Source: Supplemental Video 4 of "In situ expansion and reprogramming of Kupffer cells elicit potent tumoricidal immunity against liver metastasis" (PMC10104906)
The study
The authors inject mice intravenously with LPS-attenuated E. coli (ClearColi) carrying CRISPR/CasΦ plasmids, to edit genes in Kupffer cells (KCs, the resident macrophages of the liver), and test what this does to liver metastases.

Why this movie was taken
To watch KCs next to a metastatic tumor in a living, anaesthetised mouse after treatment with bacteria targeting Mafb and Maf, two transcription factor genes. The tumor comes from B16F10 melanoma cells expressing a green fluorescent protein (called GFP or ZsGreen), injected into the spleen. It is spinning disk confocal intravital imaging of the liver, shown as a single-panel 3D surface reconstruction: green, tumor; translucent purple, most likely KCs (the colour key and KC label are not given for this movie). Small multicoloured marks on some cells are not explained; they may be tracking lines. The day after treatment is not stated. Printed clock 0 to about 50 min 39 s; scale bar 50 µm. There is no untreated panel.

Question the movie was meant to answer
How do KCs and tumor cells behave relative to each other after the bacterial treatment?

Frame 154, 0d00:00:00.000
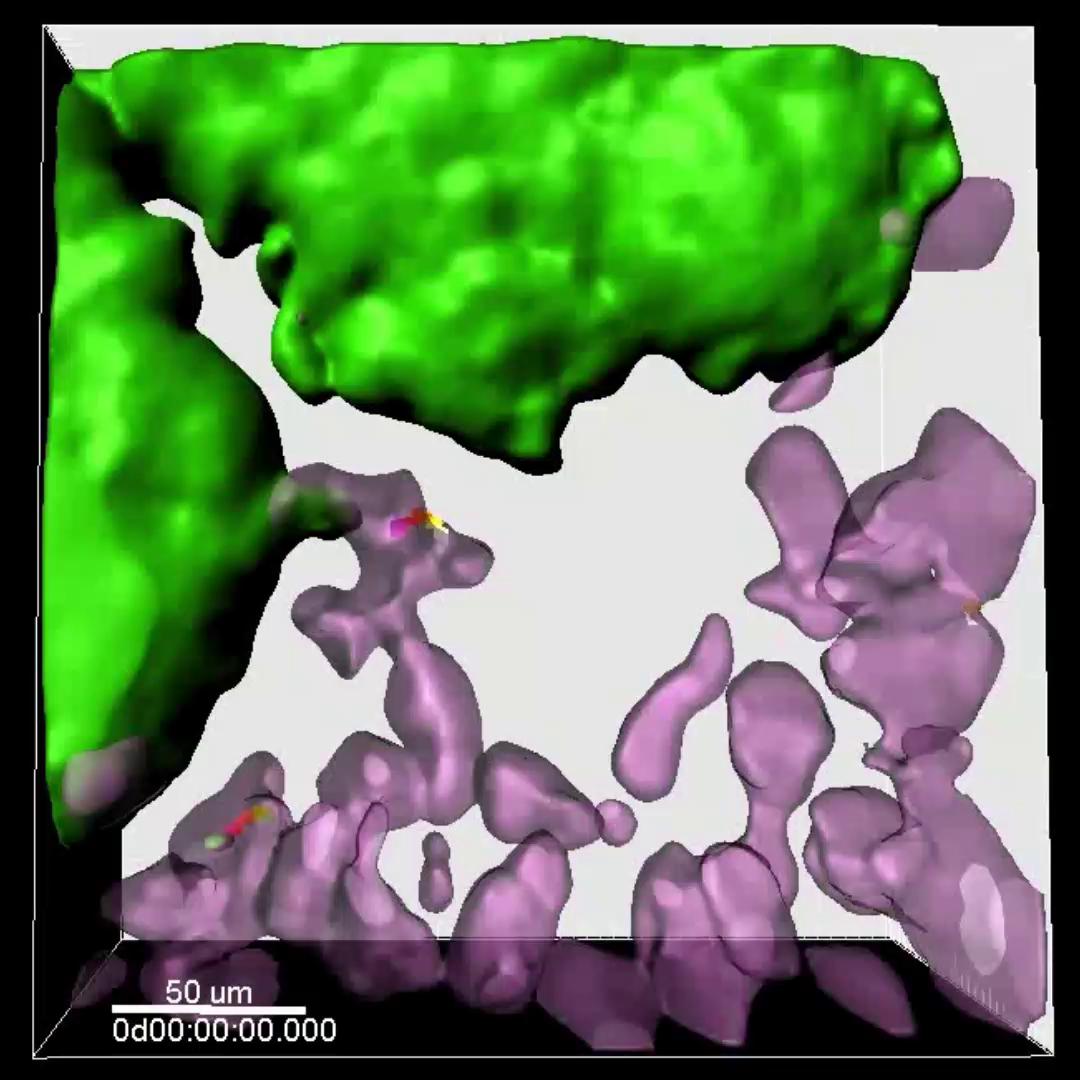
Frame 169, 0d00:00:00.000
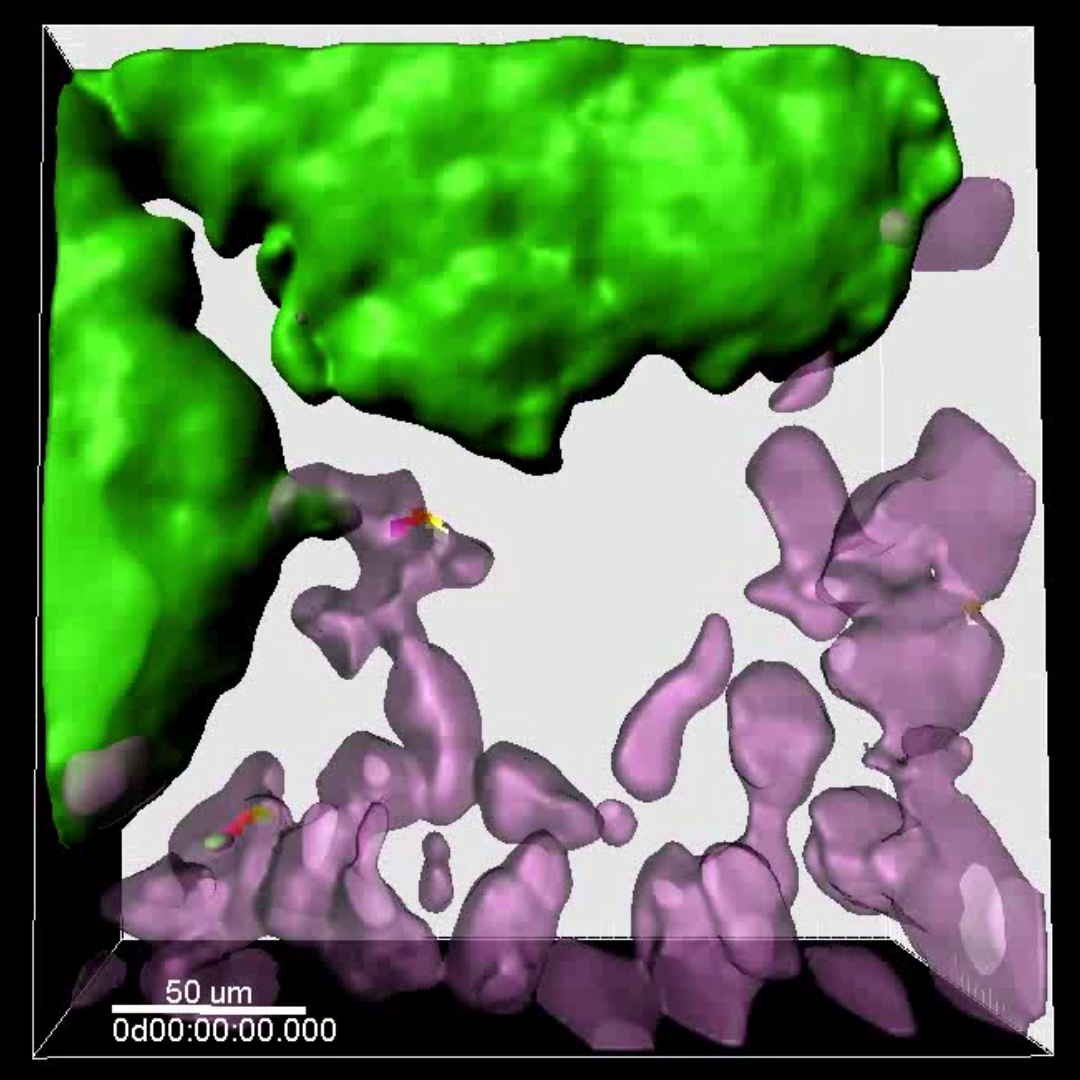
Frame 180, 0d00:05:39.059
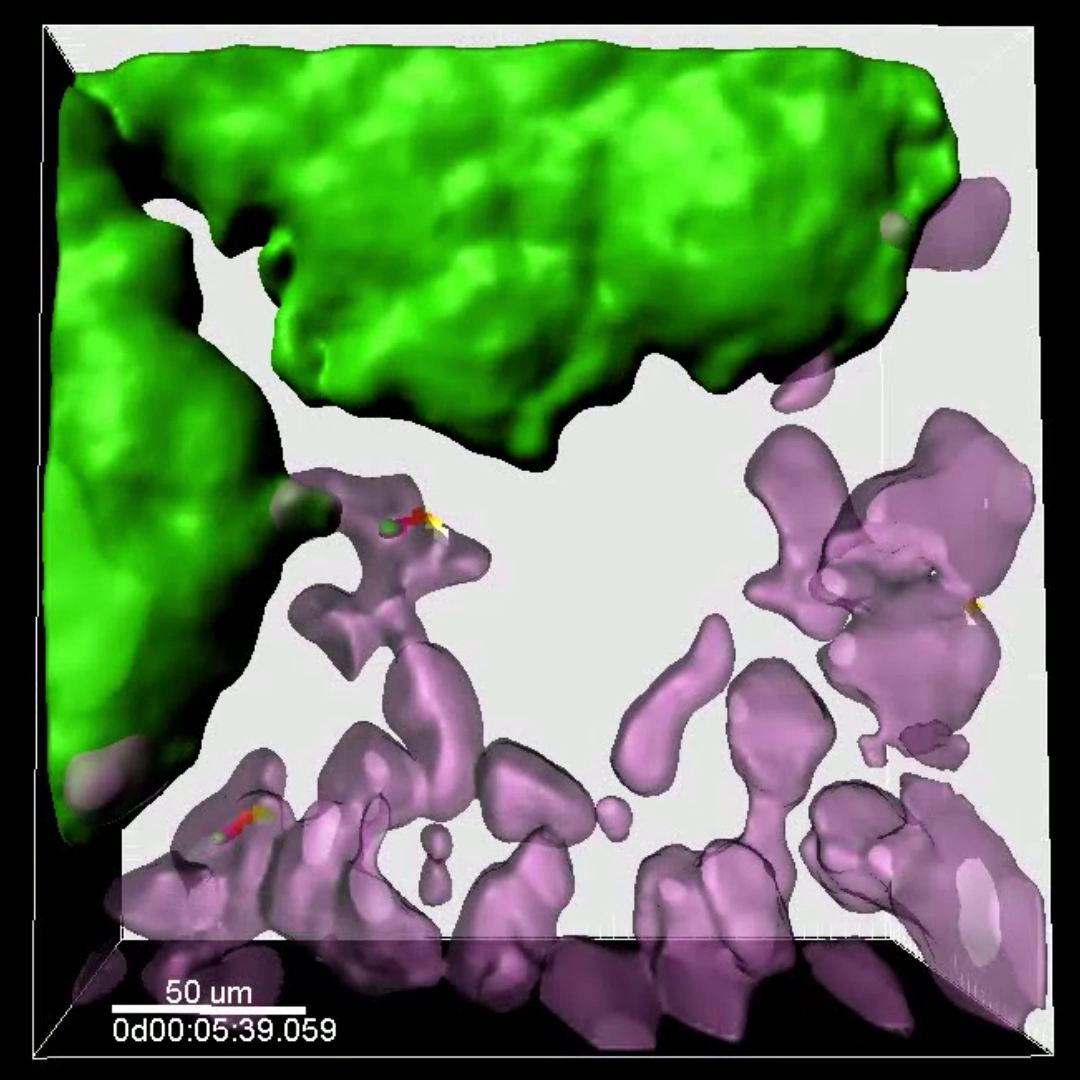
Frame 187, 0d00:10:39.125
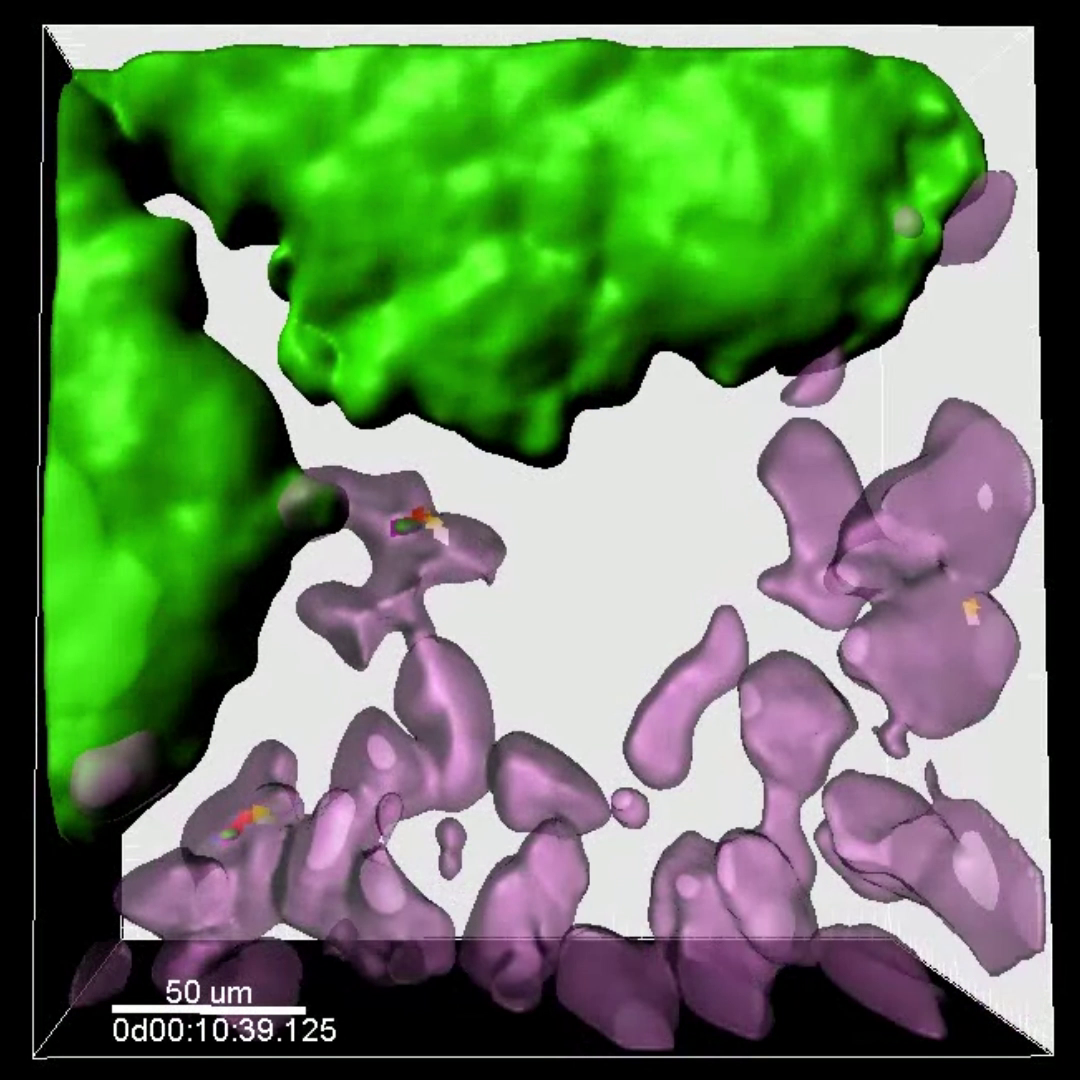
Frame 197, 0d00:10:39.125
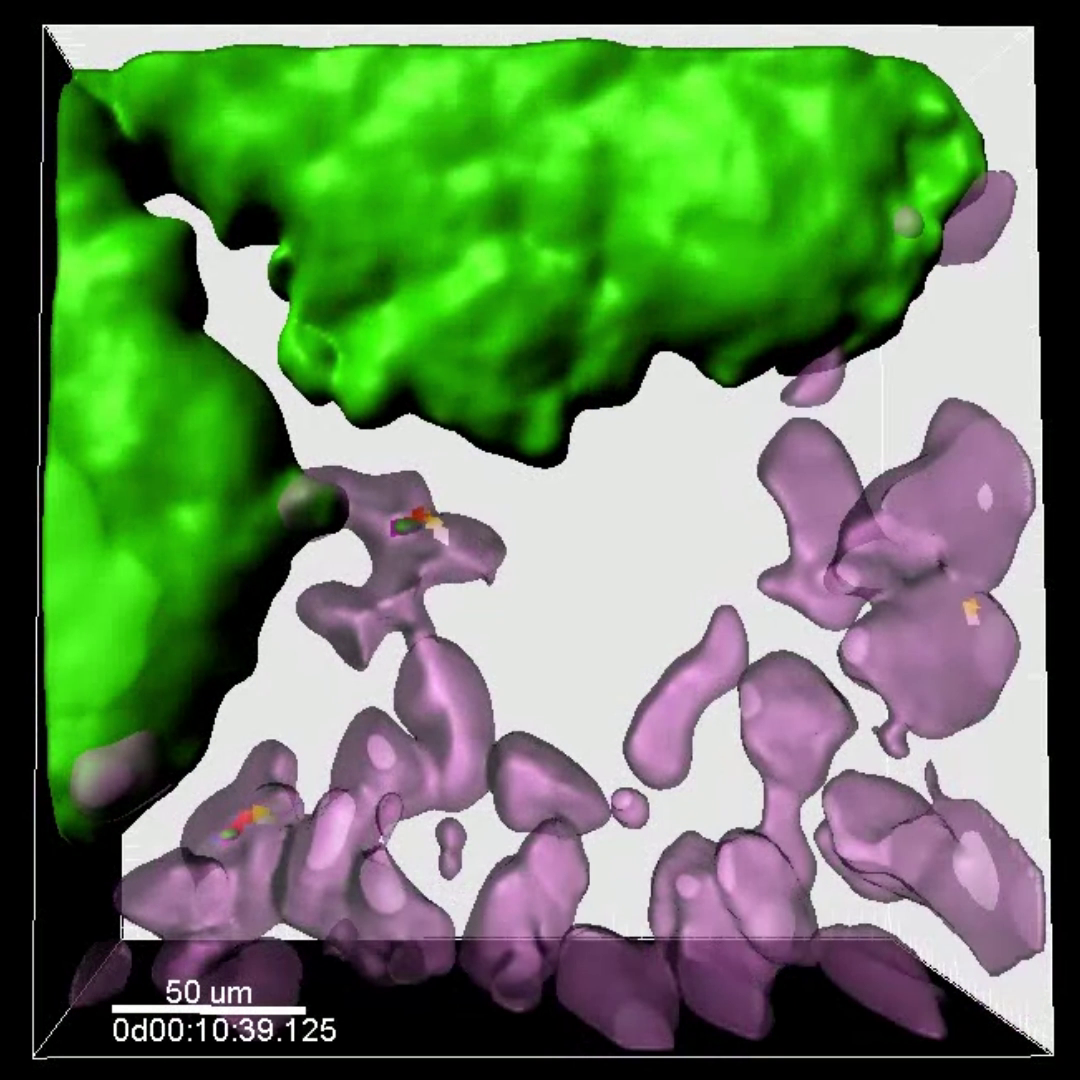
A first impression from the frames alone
Tumor projection and bead appear to exchange material in two rounds: a stretch, then a separation that leaves a larger piece. Seen: the tumor projection inside the KC outline is long at 0 min. It is blunt at 5-10 min, when a separate bead about 5 µm wide appears. It lengthens again at 15-30 min, is continuous as a thin strand at 35 min, and ends thick and blunt at 50 min, when the bead is largest (about 14 by 11 µm) and about 8 µm away. Projection shortening and bead gain therefore coincide at the start and end, as repeated nibbling through a re-formed tether would predict. Known: macrophages can take up target-cell material in bites within minutes. Against it: from 20 to 30 min the bead grows without the projection shortening, and a thin neck hovering around the surface threshold could make one continuous melanoma process look cut and rejoined. Inference: episodic transfer along a persistent bridge is possible but unproven.

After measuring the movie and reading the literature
Tumor "bites" probably one thin, flickering tumor strand
In the one contact filmed, a green tumor piece inside the outline of a liver macrophage seems to be cut off, rejoined and cut again, but it keeps growing while drawn as separate and the tumor stub does not shrink at the second cut, so one thin strand flickering around the drawing threshold is a likelier, though untested, explanation than two rounds of biting.

The test that would settle this finding, tumor signal in the neck of the raw stack, cannot be run on a rendered movie. What follows is one contact in one movie.

A branched Kupffer cell touches a blunt projection of a melanoma mass in a treated mouse liver. A green bead inside its outline seemed to be bitten off, reconnected, and bitten off again, larger. The shapes are there; two rounds of exchange are not supported.

There are 11 images, 5 minutes apart. The bead appears at 5 minutes, is joined by a strand at 35, and is separate at 40, 45 and 50, nearly touching at 45. It grows from about 16 to 76 µm² on screen.

Most of the projection's apparent lengthening is drift. Against the Kupffer cell's own edge, the tip shortens by 5-6 µm at first and slowly regrows. Donor loss accompanies bead gain in one of the two claimed rounds. At the second, both grow. The bead also grew in 5 or 6 of 7 intervals while drawn as separate. A severed piece should not gain tumor material, so I infer a hidden neck, movement in depth, or changing signal.

On the upper mass's rim, with no Kupffer cell touching, one spike becomes nearly detached and then merges. In Movie 5, one piece that is really released from a tumor cell into an edited macrophage does not grow.

Several results go against me. The first shortening coincides with the bead's appearance. Projection and bead change in opposite directions in 6 of 10 steps, although the steps are uncorrelated (r = -0.02). The scene's green area grew only 4% by 30 minutes, too little to explain the bead. The rim islet was never cleanly isolated by my segmentation. The final gap is nearly 10 µm, as a real release would give. Movie 5 also shows a second tiny free dot, so several small pieces from one contact are possible there.

I put a flickering thin process at about 60%, the authors' single grab at 20%, a separate object moving in depth at 14%, and two rounds at 6%. The sequence repeats in 0 of 2 testable movies.

Figure 6C shows this contact but stops at 25 minutes, before the join. The authors say they cannot separate nibbling from uptake of dying-cell debris. The nearest outside paper, PMC13253326, shows stretching and pinching of the same tumor line, with pieces of at most about 0.05 µm³. What remains new is only an unexplained join in one contact.

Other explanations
(1) Authors' reading, a single grab of a tumor fragment: about 20%. For: shortening as the bead appears; 1 clear example in Movie 5. Against: growth while separate in 5-6 of 7 intervals, strand at 35 min. A single late release at 50 min also falls here.

(2) A separate object (another process, apoptotic body, debris) moving up in depth and growing on screen as it emerges through the purple surface: about 14%. For: large drift, bead brightening as it grows, authors cannot exclude apoptotic bodies. Against: strand aligned with the projection at 35 min. Depth cannot be measured in this fixed view.

(3) Two rounds of biting through a re-formed tether (the finding): about 6%. For: separate, joined, separate larger; donor loss in the first round. Against: no donor loss in the second (1 of 2), growth while separate, separation already at 40-45 min, 0 of 2 testable movies repeat it.

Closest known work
Nearest outside work: PMC13253326 (opened, passages): cultured macrophages with B16-ZsGreen; target stretched into the macrophage, vesicle cut off within one 30 s frame, process under 10 min, tether lost into vesicle or donor, some protrusions retract without release. Same: stretch, pinch, retraction, same tumor line and protein. Differs: pieces up to about 0.05 µm³ against a bead over 10 µm wide; no rejoining with growth in the passages read.
PMC10104906 (source, opened): same event, read as a grab.
PMC3022012 (opened, passages): reversible B-cell uropods captured by macrophages, sub-micron transfer, antibody-coated, in vitro.
PMC11838726 (opened, passages): small bites from low-tension antibody-coated targets; no tether rejoining in passages read.
PMC12533311 (opened, passages): later Kupffer-cell paper that cites the nibbling.
Left as new: only the separate-joined-separate sequence in 1 contact, which I do not accept as two bites.

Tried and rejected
Raw screen length of the projection was rejected because of drift of about 10 µm; a local Kupffer-cell edge was used. Loose darkness cut-offs leaked into shaded purple, so several gaps failed; strict values were used. Upper-mass silhouette area was rejected because masses merged at some times. Global tumor expansion was tested as a full cause and is too small and late. Conservation of screen area failed, but screen area is not mass. Automatic islet isolation failed; that control is visual. Three further searches returned no title or opening describing an in vivo two-round, rejoining bite. Tests not possible here: raw neck intensity, threshold variation, depth, faster sampling.

